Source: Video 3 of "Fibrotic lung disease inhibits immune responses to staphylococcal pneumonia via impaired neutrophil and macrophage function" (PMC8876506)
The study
The authors give mice bleomycin to cause lung fibrosis, or saline as the control, infect some with the bacterium MRSA, and test how their immune cells behave. Part of the work tests how neutrophils taken from bone marrow move under agarose in a dish.

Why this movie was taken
It is one of a set of four (saline or bleomycin mice; front or back side of the well). This one shows bone marrow neutrophils from saline-treated mice at the back side of their well, the side facing away from the source of WKYMVm (100 nM), a formyl peptide receptor agonist used as attractant. Cells were loaded into wells cut in the agarose; the attractant was in a separate centre well. Cells are stained with CellTracker Red, a whole-cell dye, shown here in grey. Single panel, widefield fluorescence, 10x objective. Stated timing: 20 s intervals for 3 h; no clock is printed, and many frames in the file may be repeats. Scale bar 200 µm.

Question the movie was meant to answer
Do neutrophils leave the well on the side facing away from the attractant, and if so, how many, how far and in which direction?

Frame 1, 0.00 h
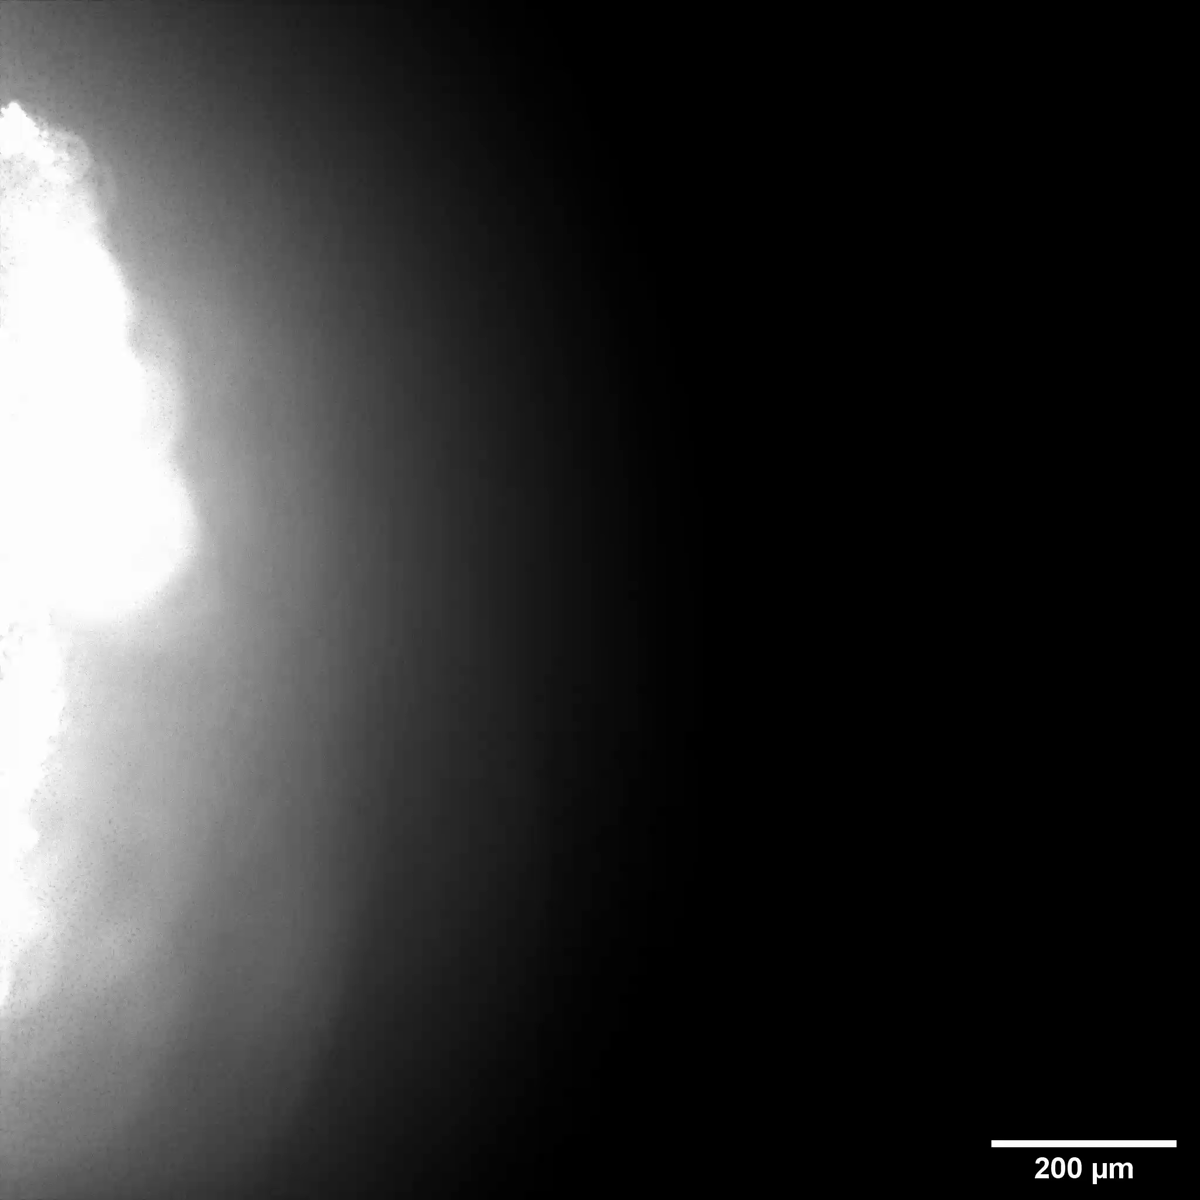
Mouse bone marrow neutrophils sit packed in a well cut in agarose, and to leave it they must squeeze into the thin space between the gel and the floor of the dish. WKYMVm diffuses from the centre well on the far side of this one. Neutrophils are known to sense it through formyl peptide receptors, whose Gi signalling drives Rac and actin polymerisation at the front while myosin II contracts the rear. Cells that read the gradient well should head toward the source, so few should emerge here. Cells that are merely stimulated to move (chemokinesis), or that crawl spontaneously, could come out on this side too. This makes the back edge a test of directional control as well as motility.

At the start, the neutrophils are still confined: CellTracker Red is saturated in a dense, lobed mass along the well margin, where single cells cannot be resolved, and no distinct cell can be seen in the open agarose. The uneven lobes probably reflect how the cells settled against the cut edge, though some may already lie just under the gel. The smooth halo is most likely out-of-focus light from the crowded well rather than migrating cells, and it could hide dim cells close to the edge.

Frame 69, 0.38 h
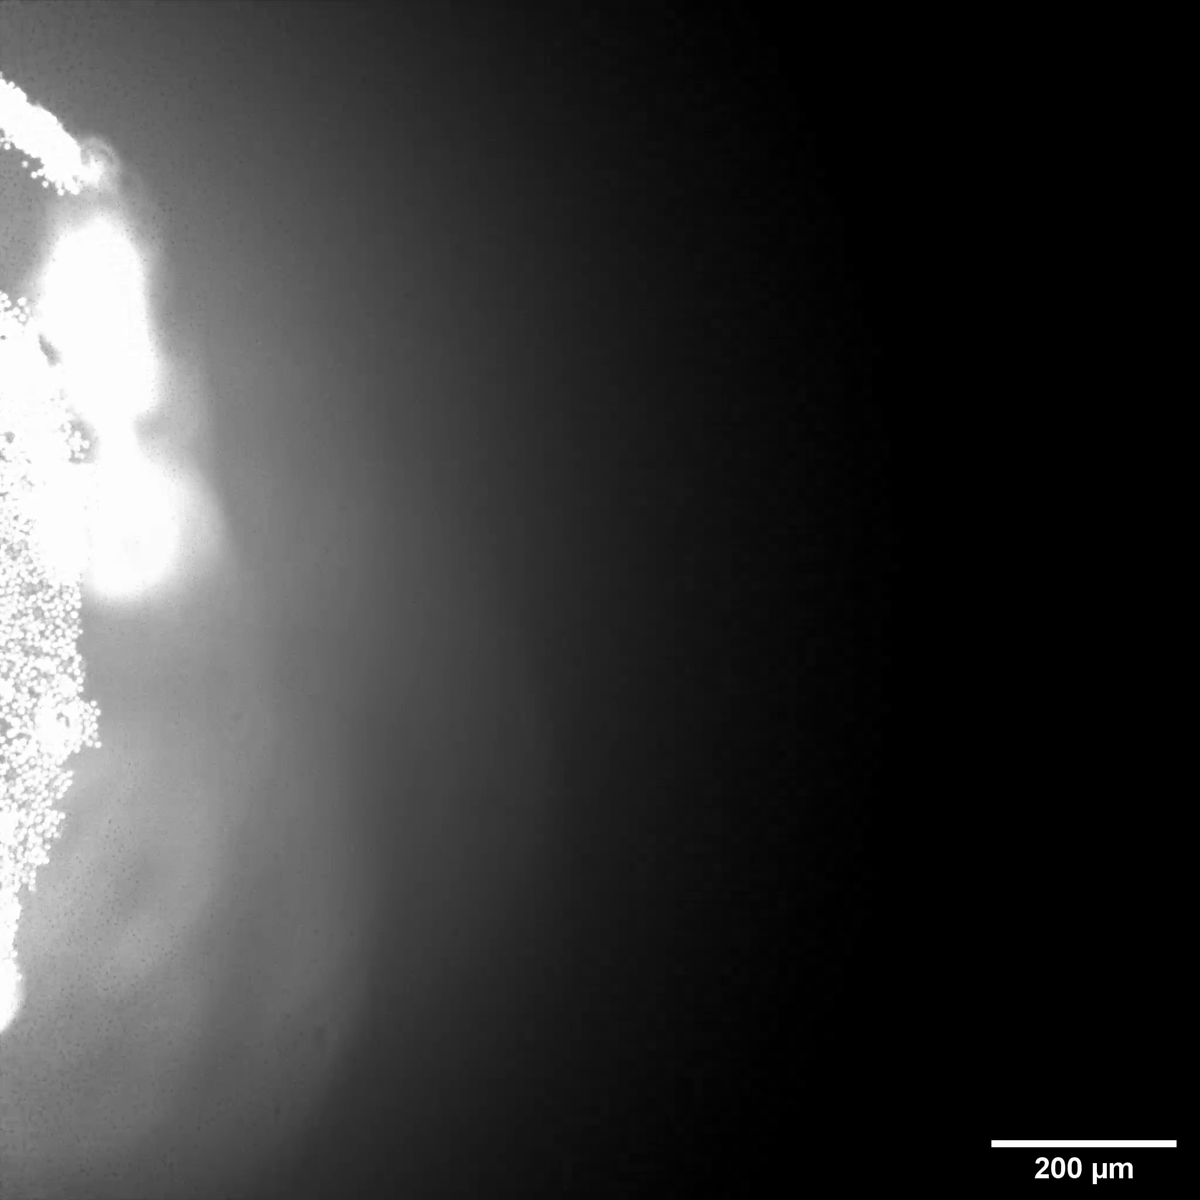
The neutrophils are rearranging inside the well rather than leaving it. The packed mass has loosened: a cell-free gap opened early near one end and widened, dark holes appeared within the mass, and the large clump narrowed into two joined lobes. Beside it, a sheet of individually resolved cells has come into view, probably because cells settled onto the dish floor, although improving focus or less saturation would also reveal them. Most look round, without an obvious elongated front and rear, so polarised crawling is not evident at this resolution.

The sheet's edge lies roughly 30 µm farther out, but the rim of the lobes shifted about 20 µm the same way, so most of this is drift and it is weak evidence for migration. No distinct cell has entered the open agarose. Cells may be moving toward the WKYMVm side, but settling or convection could equally thin the mass. The lobes stay blurred beside sharp cells, making them more likely a raised clump than cells squeezed under the gel, as I had allowed earlier.

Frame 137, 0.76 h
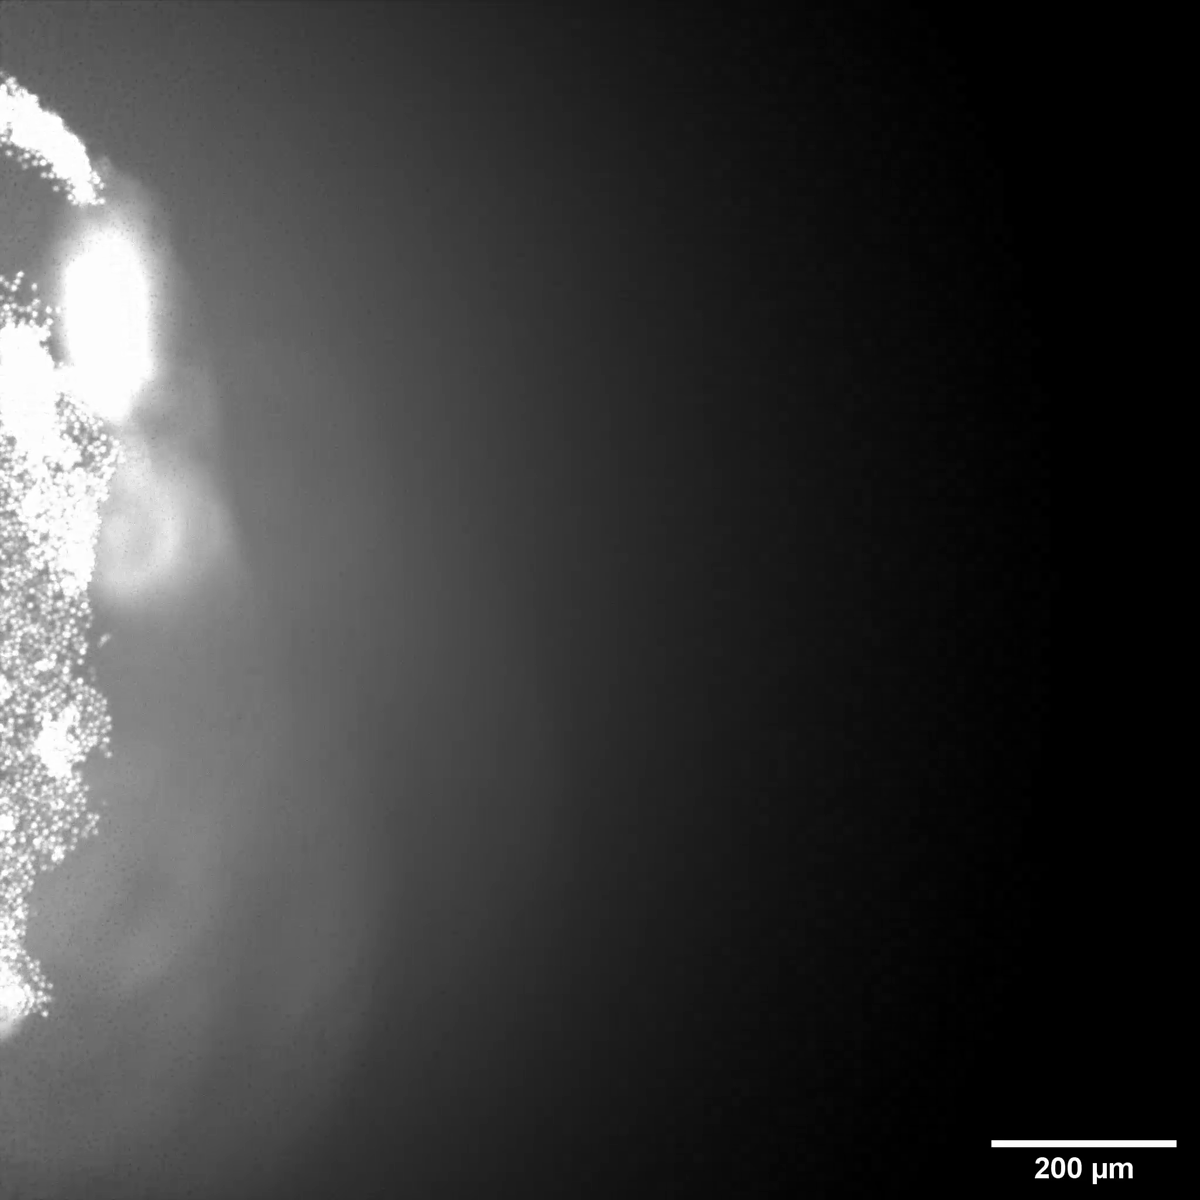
The neutrophils are still held in the well, but one cell has now made the first excursion beyond the sheet. From about 0.71 h a bright body pokes out of the sheet's edge, just past the fading lobe, and over the next few minutes it separates as a dim, elongated cell about one cell length away. Because it can be followed out of the sheet, a cell polarising and squeezing under the agarose is likelier than loose debris. One such cell shows motility, not a direction.

The sheet bulges roughly 15 µm farther out, yet the neighbouring clumps and the blurred lobe move a similar way, so most of this is probably drift. Within the sheet, cells remain mostly round while gaps open between them, and single cells emerge from the clump at its far end. The lower raised lobe fades to a faint ring while the other stays saturated, so the two cannot be compared. The diffuse glow around them fades by a similar proportion, so dye bleaching could explain the dimming as well as cells dropping out of the lobe.

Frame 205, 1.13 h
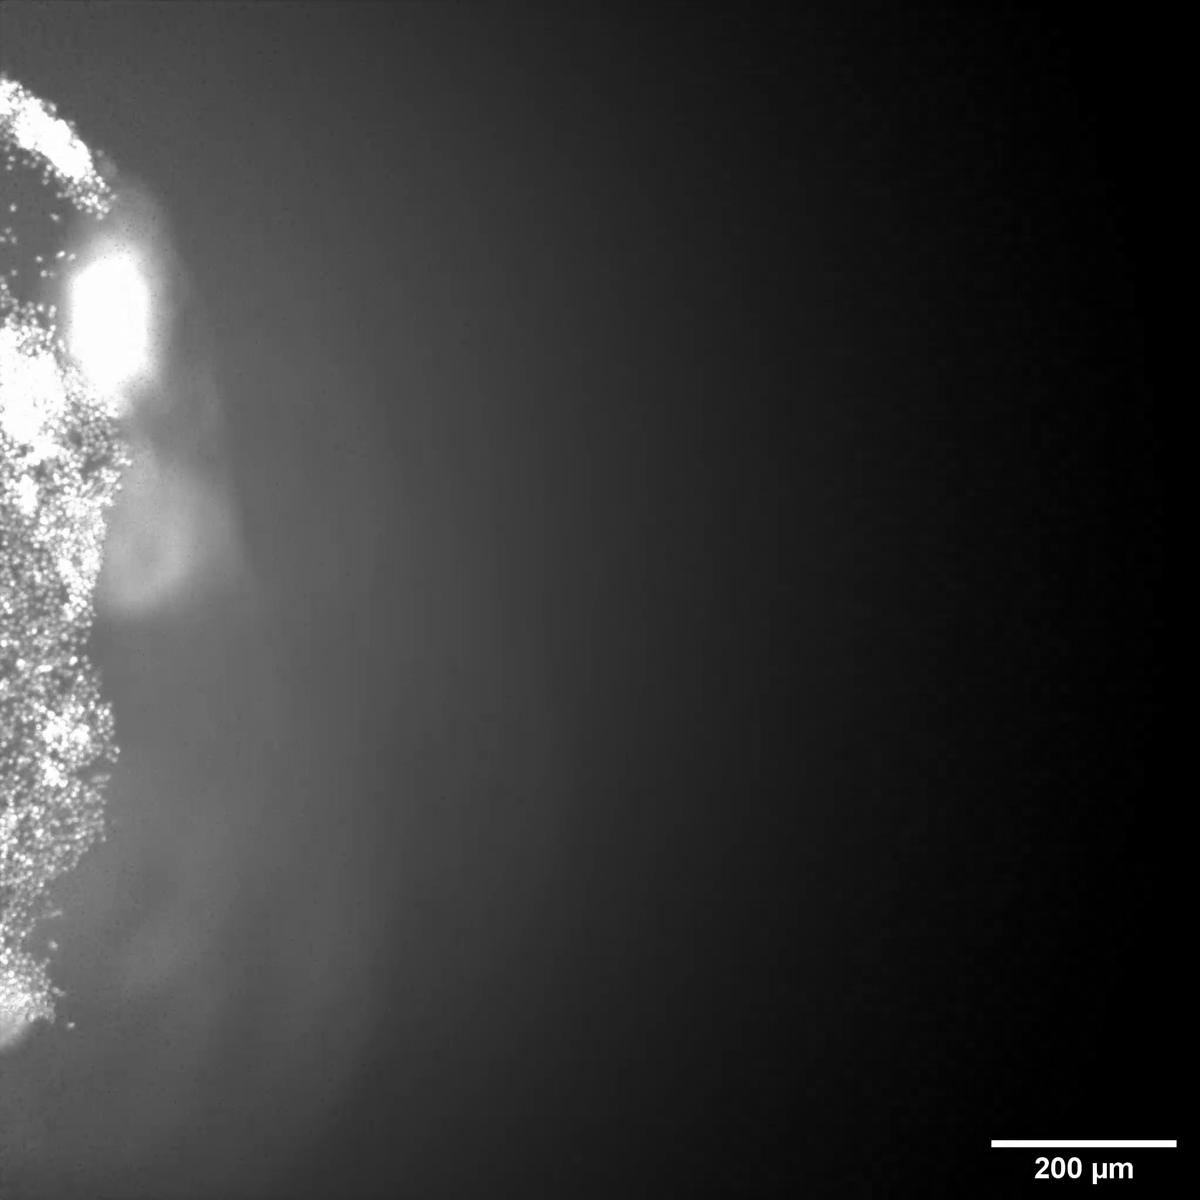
The neutrophils are becoming more dispersed inside the well, but they are still not invading the agarose on this side. The packed arc at one end loosens into single cells, scattered cells appear in the gap that had been empty, and gaps widen within the sheet. Its cells now look less uniformly round and more irregularly grouped, which would fit the start of polarisation and crawling driven by actin, although settling, fading dye or a focus change could give a similar look.

The elongated cell seen outside at 0.76 h turns back and touches the sheet again by about 0.80 h, so it was a short excursion, not a sustained escape, and it shows that cells can already re-orient under the gel. At the opposite end, one or two cells reach about 10–20 µm beyond the clump and hover there; the rest of the edge moves outward by about a cell diameter or less, with no persistent outward stream. Cells are probably loosening and moving locally, but this view cannot show whether they are heading toward WKYMVm. The raised lobes keep shrinking or dimming.

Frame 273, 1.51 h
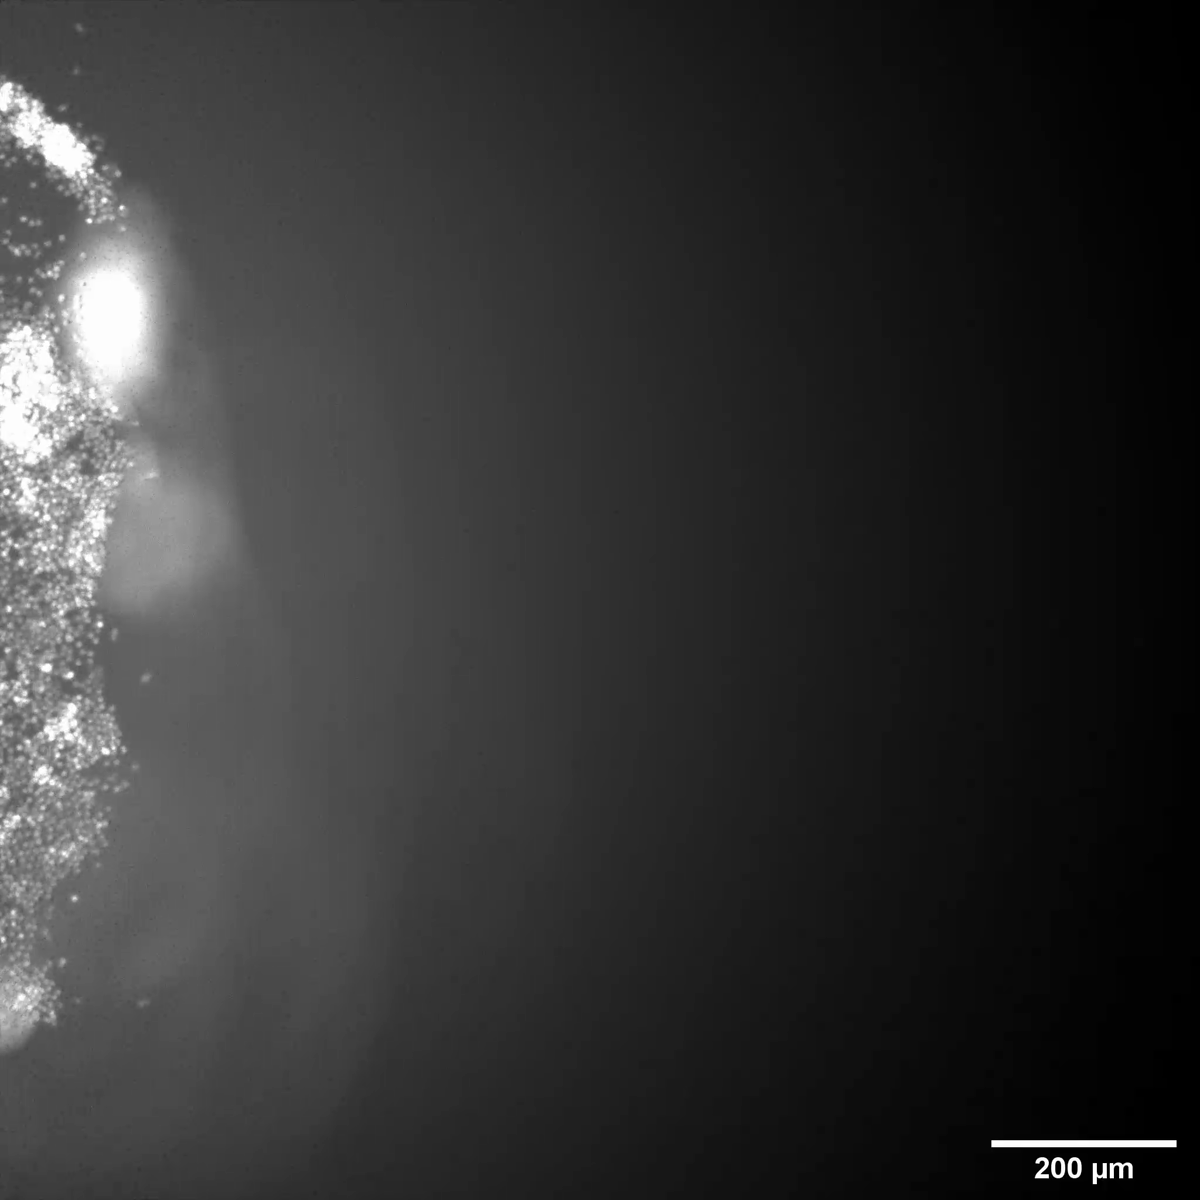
Neutrophils are now leaving the well on the side facing away from WKYMVm, and this time the escape is sustained. It starts at the two ends: from about 1.16–1.22 h one cell crawls out past the lower clump, and two or more leave the packed arc at the upper end, each roughly 40–60 µm out by about 1.35 h. The middle of the sheet follows later: a cell reaches its edge by about 1.37 h, then moves outward and along the margin to roughly 40 µm from it, a net 7 µm/min if the stated times hold, a plausible neutrophil crawling speed. By 1.51 h the farthest are about 80–90 µm out.

Their scattered positions and differing paths, while the raised lobes stay in place, fit individual crawling under the gel better than drift. Actin-driven protrusion with rear contraction probably moves them, but outward travel does not follow the expected gradient. Chemokinesis or spontaneous motility is therefore likelier than chemotaxis, although cells could also be dispersing from the crowded well.

The escapees are a tiny minority: most of the sheet remains packed and round, which weakens my 1.13 h suggestion of broader polarisation. The bright lobe's saturated core shrinks further, which fading alone could produce, and the lower lobe loses its ring.

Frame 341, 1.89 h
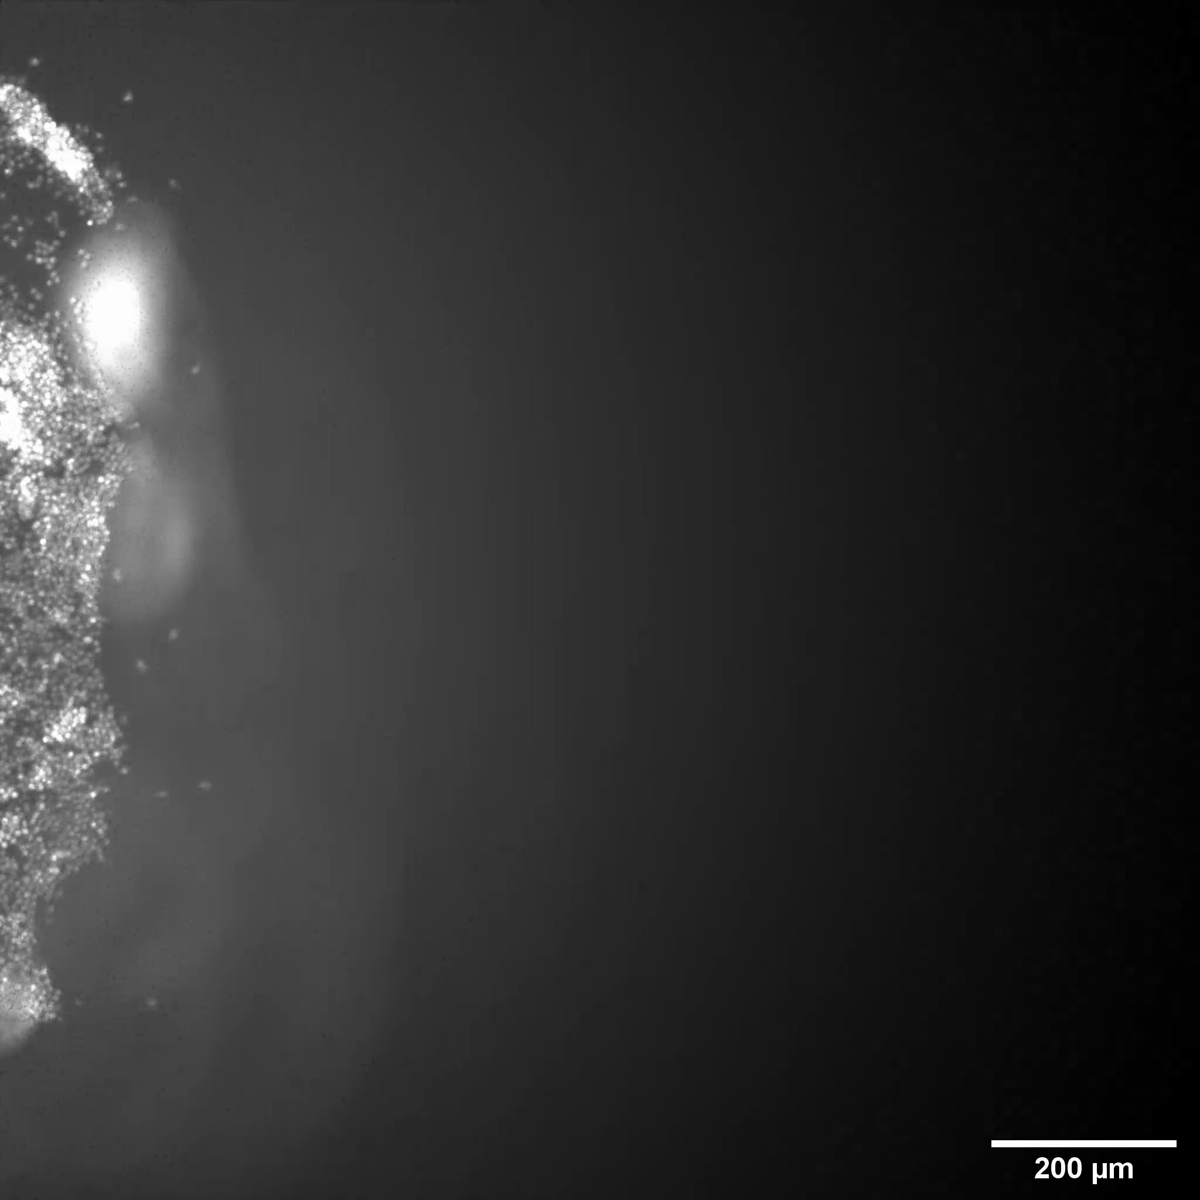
The escaped neutrophils now crawl individually, but without a shared heading. One leaves the sheet's edge near the lower lobe, travels roughly 95 µm outward by about 1.72 h, then turns and is back at the sheet's edge by 1.89 h. If the stated times hold, its fastest steps are about 12 µm/min. Another goes out and partly returns, a third keeps outward, and a fourth moves mostly along the margin past the bright lobe.

Such mixed turning argues against drift or flow and fits persistent random crawling, with actin-rich fronts repeatedly re-forming. The returns lead toward WKYMVm, so gradient sensing might contribute, but two cells cannot separate this from chance turns.

Only about ten cells are outside, all within roughly 100 µm, and the one beyond the lower end, which had crawled out there earlier, has stopped. The sheet's edge holds. Crawlers stay sharp while crossing the blurred lower lobe, supporting a lobe raised above the crawling plane; it abruptly narrows around 1.6 h, probably by settling or a focus change.

